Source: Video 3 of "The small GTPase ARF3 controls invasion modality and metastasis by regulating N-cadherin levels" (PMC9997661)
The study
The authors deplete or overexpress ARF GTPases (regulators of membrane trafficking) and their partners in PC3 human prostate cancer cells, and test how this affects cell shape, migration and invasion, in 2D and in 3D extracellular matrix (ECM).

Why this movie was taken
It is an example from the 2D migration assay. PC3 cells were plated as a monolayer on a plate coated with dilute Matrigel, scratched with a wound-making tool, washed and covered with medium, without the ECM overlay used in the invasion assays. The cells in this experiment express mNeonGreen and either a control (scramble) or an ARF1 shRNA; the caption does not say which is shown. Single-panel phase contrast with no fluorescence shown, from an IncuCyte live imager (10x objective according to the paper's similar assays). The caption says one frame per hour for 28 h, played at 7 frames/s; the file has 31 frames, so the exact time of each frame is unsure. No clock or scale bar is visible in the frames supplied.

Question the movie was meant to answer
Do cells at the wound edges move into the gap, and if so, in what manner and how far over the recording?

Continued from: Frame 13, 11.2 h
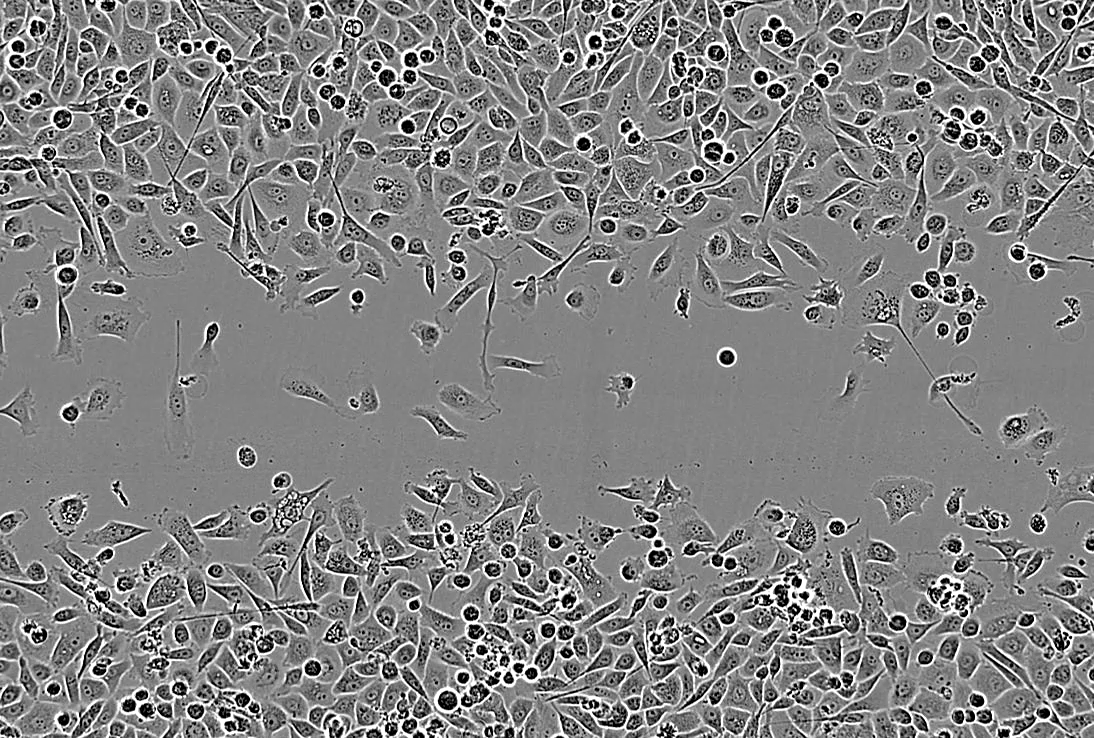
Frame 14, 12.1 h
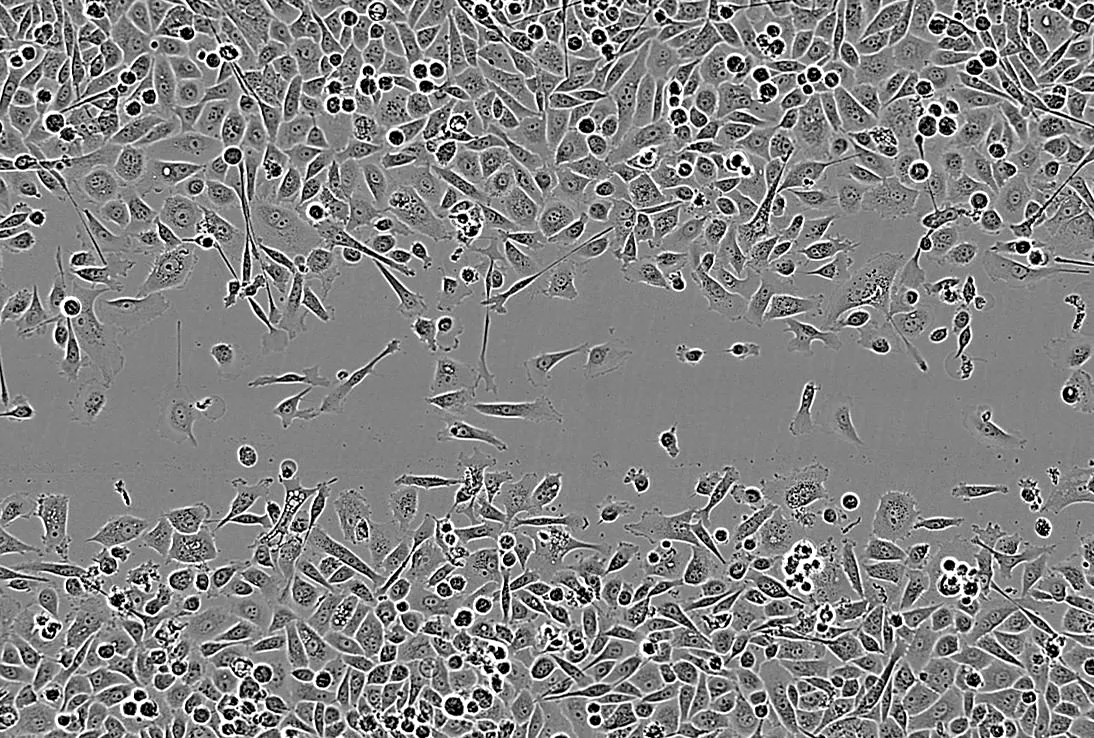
Division now adds cells within the gap, while crawling still does most of the closing. The smooth sphere has been replaced by two small, similar cells flanking its former position, each with its ruffled or broad edge facing away from the other. This strongly supports mitosis over detachment: the daughters have probably readhered and polarised apart within about an hour.

The large granular cell has shortened its tail substantially, leaving the blistered remnant behind. Its rear adhesions have therefore probably released at last, letting myosin contract the tail; the anchorage I inferred was temporary.

The lower front gains ground again where two granular cells have spread lamellae into the gap, one nearly meeting a loose file of elongated cells reaching down from the upper side. From the upper border, long spindle-shaped cells keep streaming in. The gap is thus narrowing unevenly, through local bridges of loosely associated cells rather than a continuous sheet.

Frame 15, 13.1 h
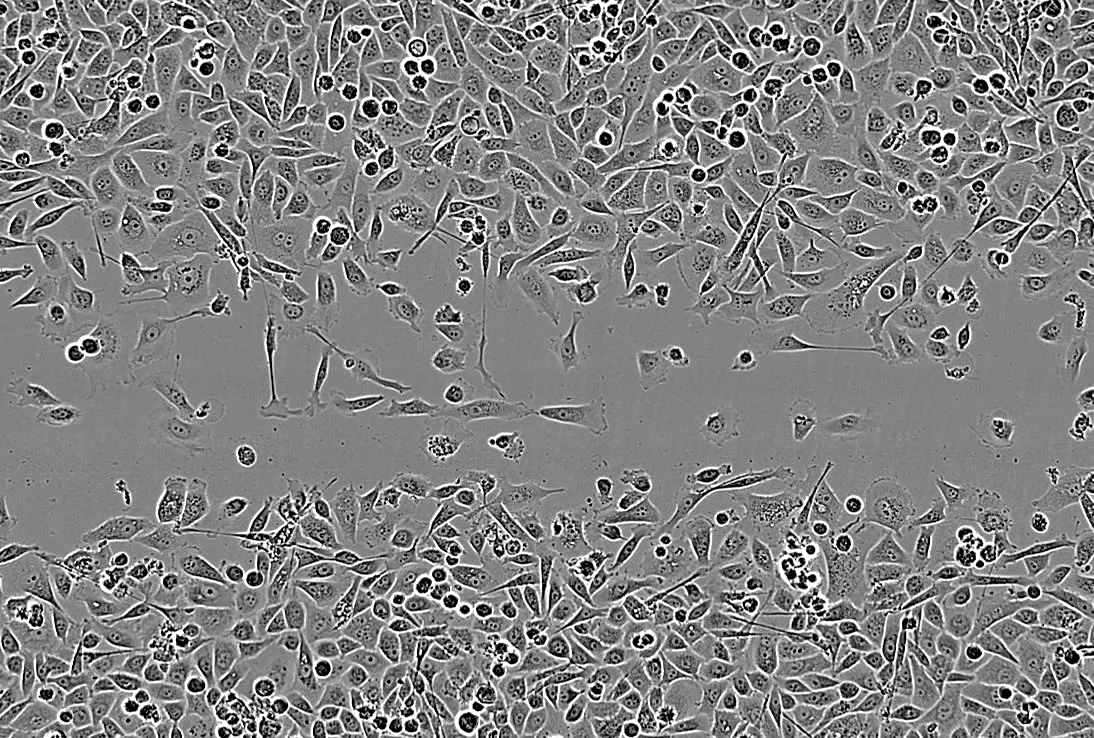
The PC3 cells are now spending much of their movement travelling along the gap rather than across it. Mid-gap, elongated cells form a head-to-tail file parallel to the borders. Its leader has a broad lamella facing away from the others and a narrow rear at its follower's tip, consistent with contact suppressing rear protrusion, though matrix tracks left by other cells could also guide the file. The bridge I inferred has not closed: a granular cell and a smaller ruffled one now occupy the remaining space.

From the upper border, a very thin cell reaches deep into the gap and ends in a fanned foot, probably actin-driven spreading on new adhesions. Along the lower front, overlapping spindle cells have stretched mostly sideways, adding little closure.

The probable daughter cells remain compact and have separated only slightly, so I overstated their post-mitotic recovery. A flat neighbour has moved up against one. Nearby, a previously compact cell has probably respread with an all-round lamella, while one isolated round cell remains inert.

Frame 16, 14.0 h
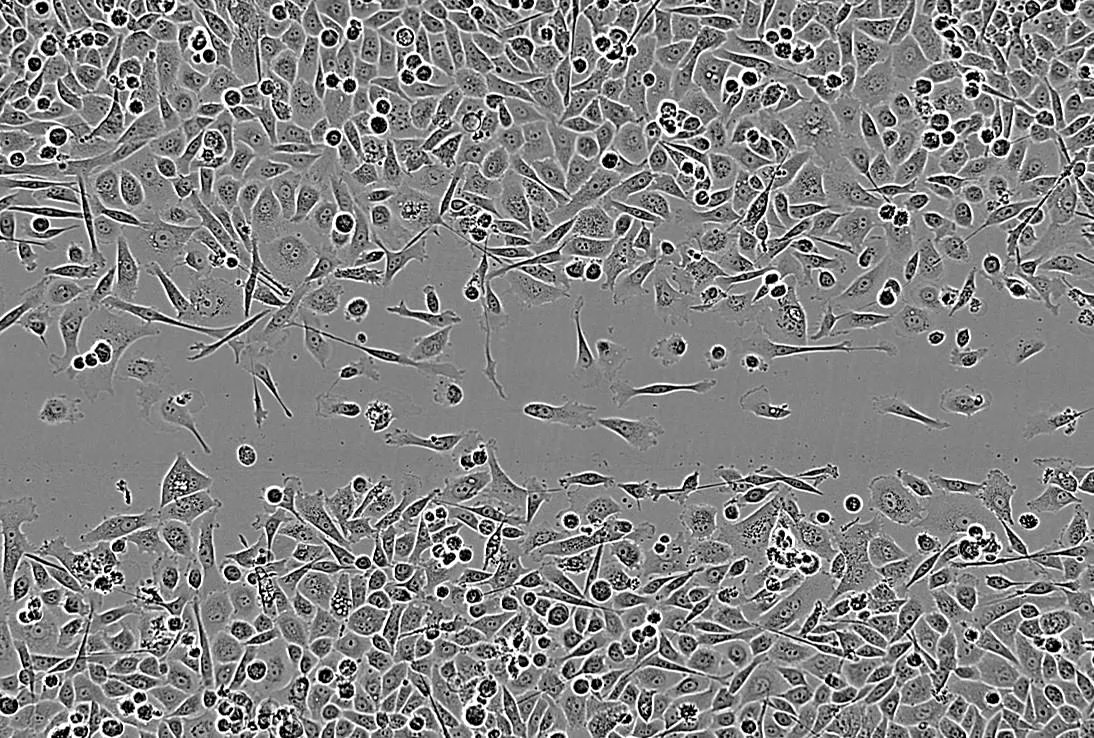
The file of PC3 cells mid-gap is breaking up, but its front pair keeps crawling along the gap. The leader still has a broad lamella in front, while the second cell, apparently last hour's follower, has lost contact with the cells behind and pushes its own lamella against the leader's rear. Contact with that rear evidently does not halt the follower, so front-to-rear following or a shared matrix track now seems likelier than strict contact inhibition.

Elsewhere, reach again fails to become advance. The fanned foot from the upper border is gone, and another long process nearby has kept its tip almost fixed, probably anchored. Many lower-front cells have stretched end to end along the border, perhaps because crowding behind and the free edge align them. Two cells there instead push triangular protrusions into the gap; one reaches a rounded pair beside a mid-gap spindle cell, nearly bridging it. The isolated round cell remains inert.

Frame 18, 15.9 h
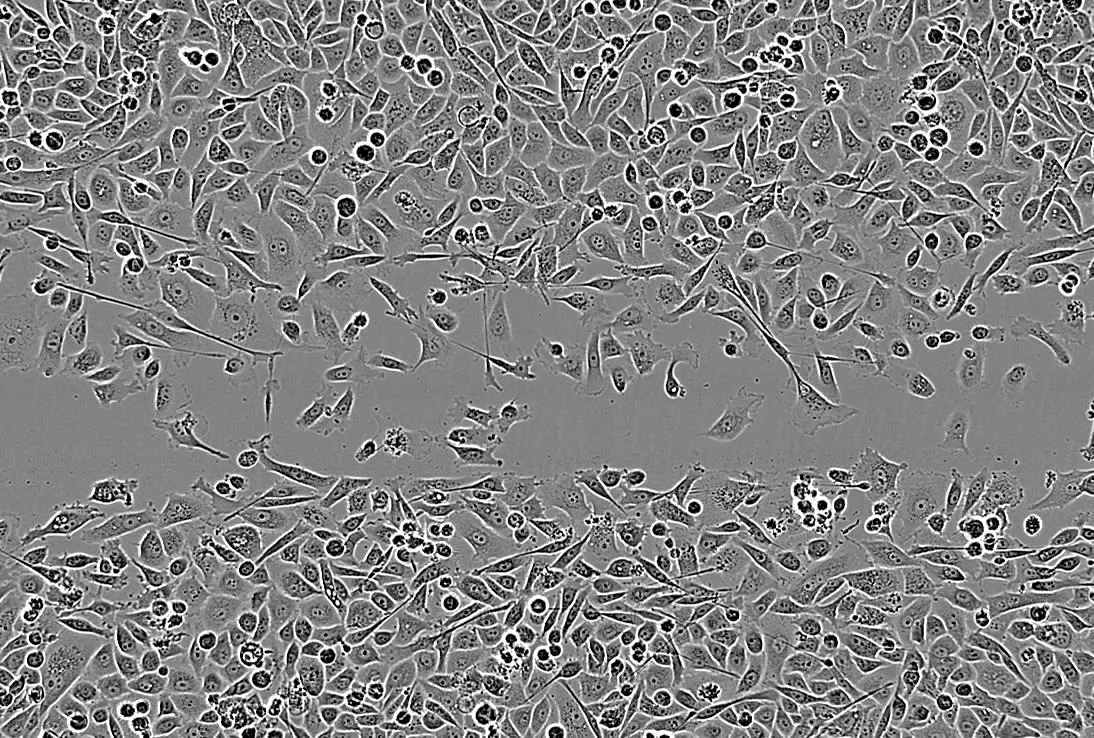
The front pair has split, and its leader has probably crawled on alone along the gap at a steady pace, still behind a broad lamella. Cells near its former followers now sit in a loose cluster nearer the upper border. Contact therefore did not bind the pair into a lasting file, so my preference for front-to-rear following was too strong; contact inhibition or a matrix track could still contribute.

The upper border advances most where long, thin cells converge on a fan-shaped front, which has pushed deeper into the gap. Nearby, the anchored process has kept its tip fixed.

The lower front has lost the two triangular protrusions. Over much of its length, cells spread along a nearly straight edge, perhaps guided by a tool-made ridge in the Matrigel. One elongated cell there now reaches the inert round cell, which still has not spread. A new group of four small cells just ahead of this edge may include recent daughters or have gathered by crawling.

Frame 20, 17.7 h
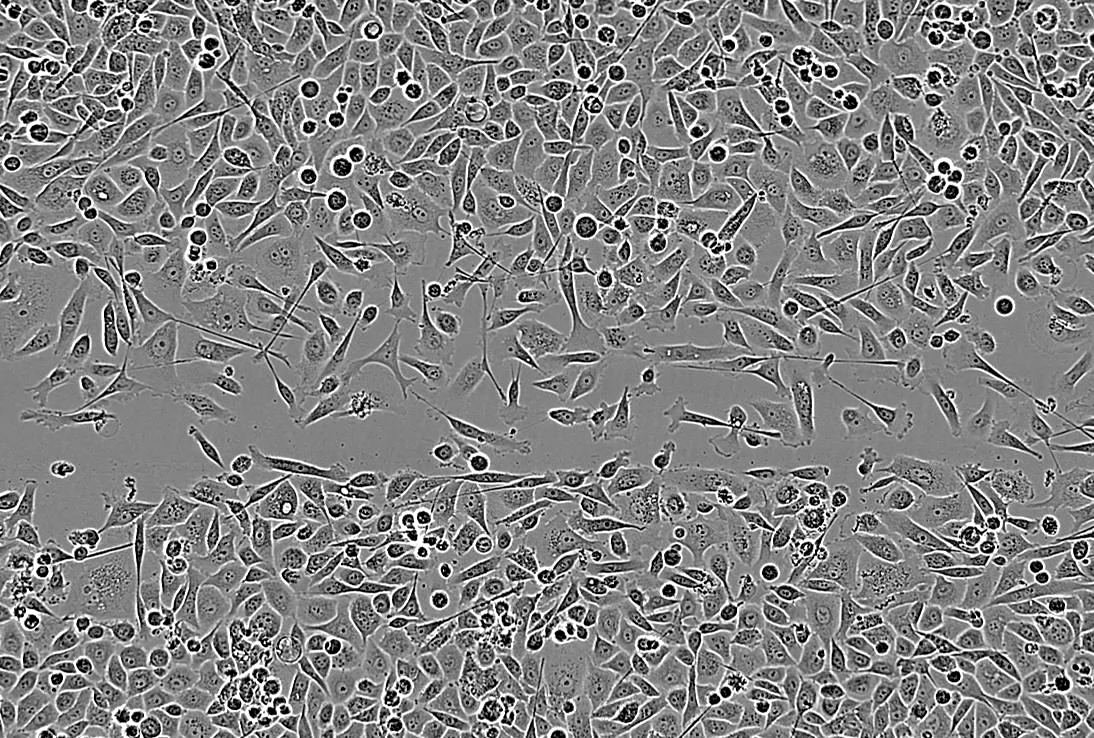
The PC3 cells are closing the gap mainly from the upper side, as dispersed crawlers fill the middle and leave a narrow, irregular strip. The lower front has hardly advanced: its cells still stretch end to end along a nearly straight edge. Its persistence fits a tool-made ridge in the Matrigel guiding their adhesions and actin, though mutual alignment could also explain it.

The four-cell group has scattered, favouring a temporary gathering over lasting cohesion. A spindle cell now occupies that area with a lamella at one end and a long tail, while a round, dark-bodied cell nearby could be entering mitosis or detaching.

The fan-shaped front from the upper border has given way to separate elongated cells, some lying along the gap, so that convergence was brief. The anchored process still holds its tip nearly fixed, now beside other cells.

The inert round cell touches a spindle cell on the gap side and an elongated lower-front cell on the other, making a slender bridge. A blistered remnant has shifted and now overlies a spread cell, which may be carrying it.

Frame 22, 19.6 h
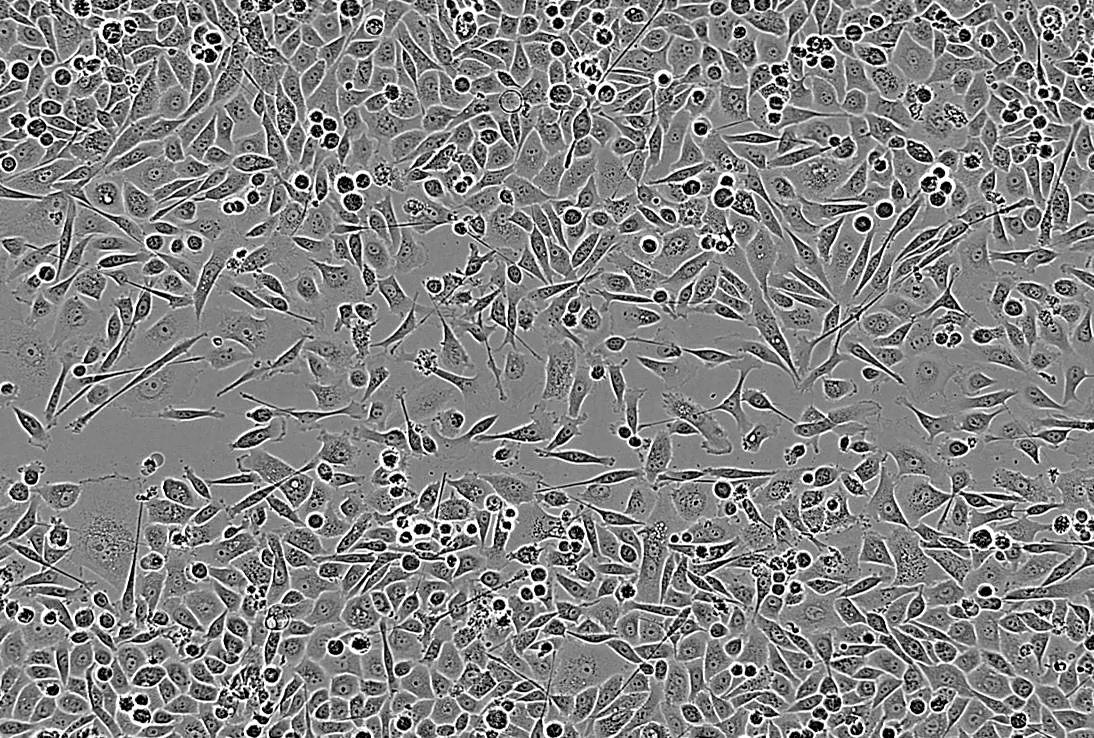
The PC3 cells have turned the narrowing strip into a patchwork of contacts and pockets, and the lower front has finally begun to help. The change is clearest where cells had been stretched end to end: several now spread lamellae toward the gap, and a vacuole-bearing cell from just behind that edge has moved up to it with a broad one. Arp2/3-driven spreading has probably overcome whatever aligned them. Any tool-made ridge is therefore at most a partial guide, not a barrier, although farther along the edge cells remain aligned.

From the upper side, crawlers now meet these cells at several points, replacing the single slender bridge, while spindle cells elsewhere converge in a V-shaped stream. Open spaces persist among the cells behind, so closure still comes from dispersal rather than sheet advance.

The anchored process has kept its tip almost fixed, suggesting durable adhesion. A blistered remnant shifted toward the upper border, then stayed beside a spread cell's tapered end, consistent with transient carrying. The inert round cell can no longer be followed confidently.

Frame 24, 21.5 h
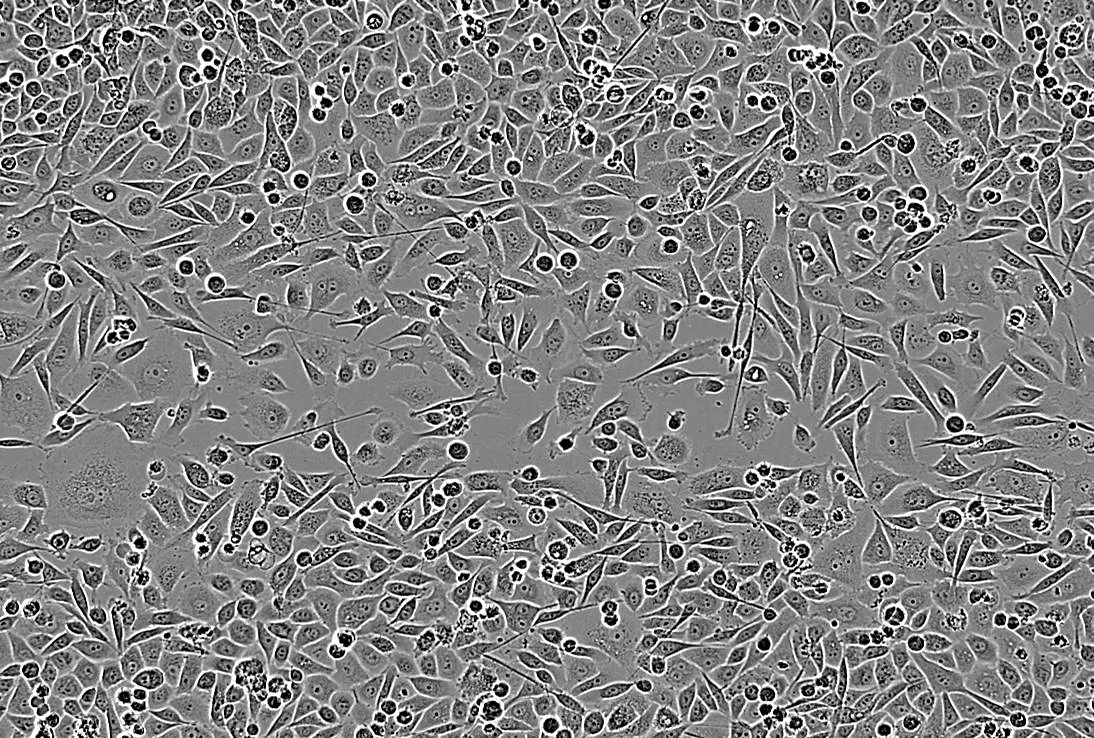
The gap keeps filling, but the PC3 cells still close it piecemeal. The most striking advance along the lower front comes from an exceptionally large, flat, granular cell, possibly polyploid, which has crawled steadily into one of the widest openings. Elsewhere that front remains nearly straight, so I overstated its change: its contribution is still local.

From the upper side, the V-shaped stream has become a set of spindle cells pointing across the gap, the farthest reaching the lower cells. Matrix tracks or crowding behind could align them.

Mid-gap, one cell has crawled along the strip while its tail tip stayed almost fixed and the tail lengthened, suggesting that front traction is outpacing the release of rear adhesions. A blistered remnant has moved deeper into the gap and now lies among spindle cells, probably carried by them. Unfilled pockets persist, so closure is incomplete.

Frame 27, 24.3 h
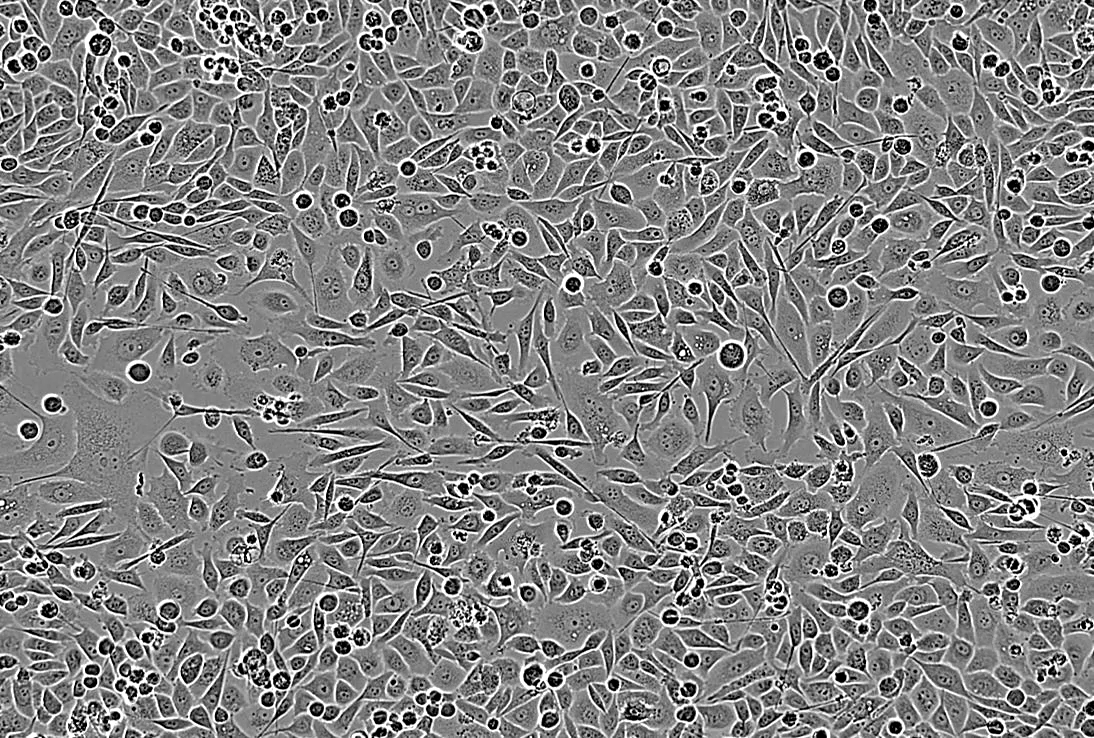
The PC3 cells have closed most of the gap, still by dispersed crawling, leaving a main opening beside the giant granular cell and small pockets elsewhere. Two flat cells in the former central opening have barely moved while spindle cells crowded in around them, so filling came mostly from new arrivals. Contacts with neighbours probably now limit net protrusion.

Many mid-gap spindle cells lie along the gap and overlap into narrow bands, so the late fill did not come from straight crossing alone. Nearby, stretched cells from the upper side converge on one point that has held for about an hour, perhaps a shared adhesion site.

The giant cell advanced early, then slowed and changed from rounded to angular with concave edges, consistent with myosin tension between fixed adhesions. My "steadily" no longer holds.

An unusually large, smooth sphere has appeared within the last hour among flat cells, and another at the lower side earlier showed a dark central bar resembling a metaphase plate. Division therefore probably adds cells as closure proceeds.

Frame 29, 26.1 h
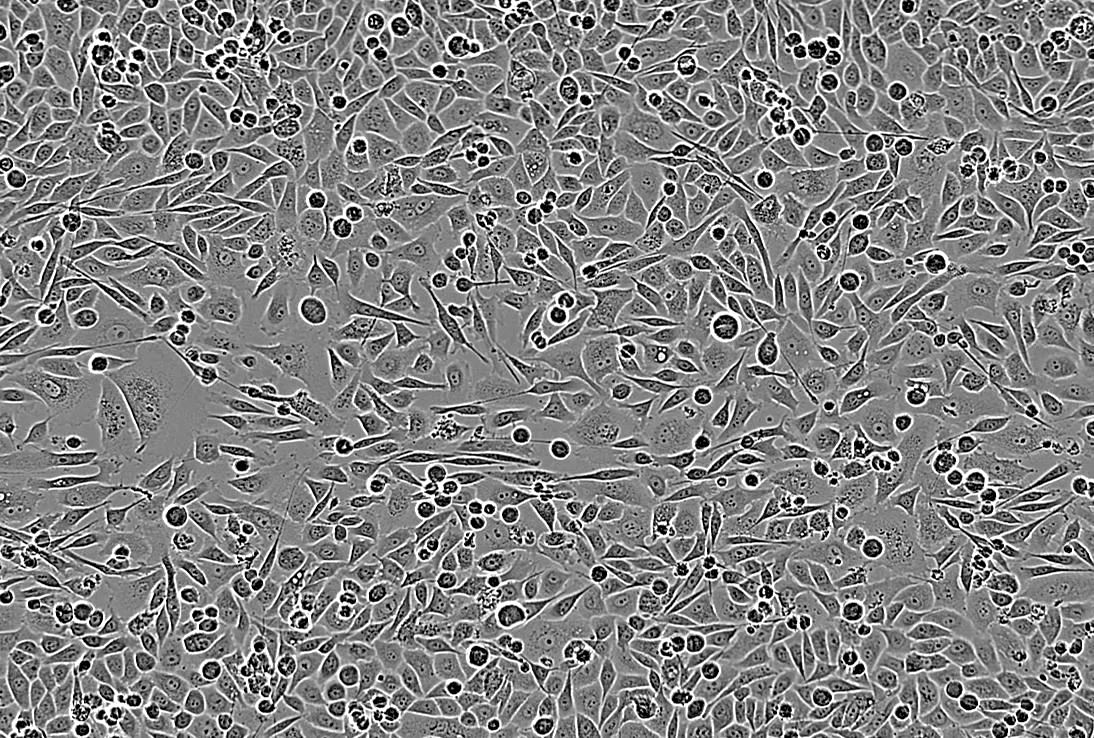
The PC3 cells are in the last stage of closure: spread and spindle-shaped cells have filled most of the strip, and gap-wide advance has given way to local rearrangement. The main exception is the giant granular cell, which first stretched and then became a fan, its broad lamella pushing along the remaining opening and a concave edge facing a neighbour behind. Its angular pause was therefore temporary; actin-driven protrusion has probably resumed on the side free of contact.

Elsewhere, the converging cells have separated and mostly shortened. One thin process still ends near the former meeting point, favouring one cell's durable adhesion over the shared site I proposed. Along the lower front, spindle cells pack into a tighter band parallel to the gap, consistent with mutual alignment under crowding.

The large smooth sphere showed a straight central bar resembling a metaphase plate but has not visibly divided, so mitosis is probably slow, perhaps because the cell is polyploid. Another large sphere has rounded up at the upper side of the gap, so division probably continues.

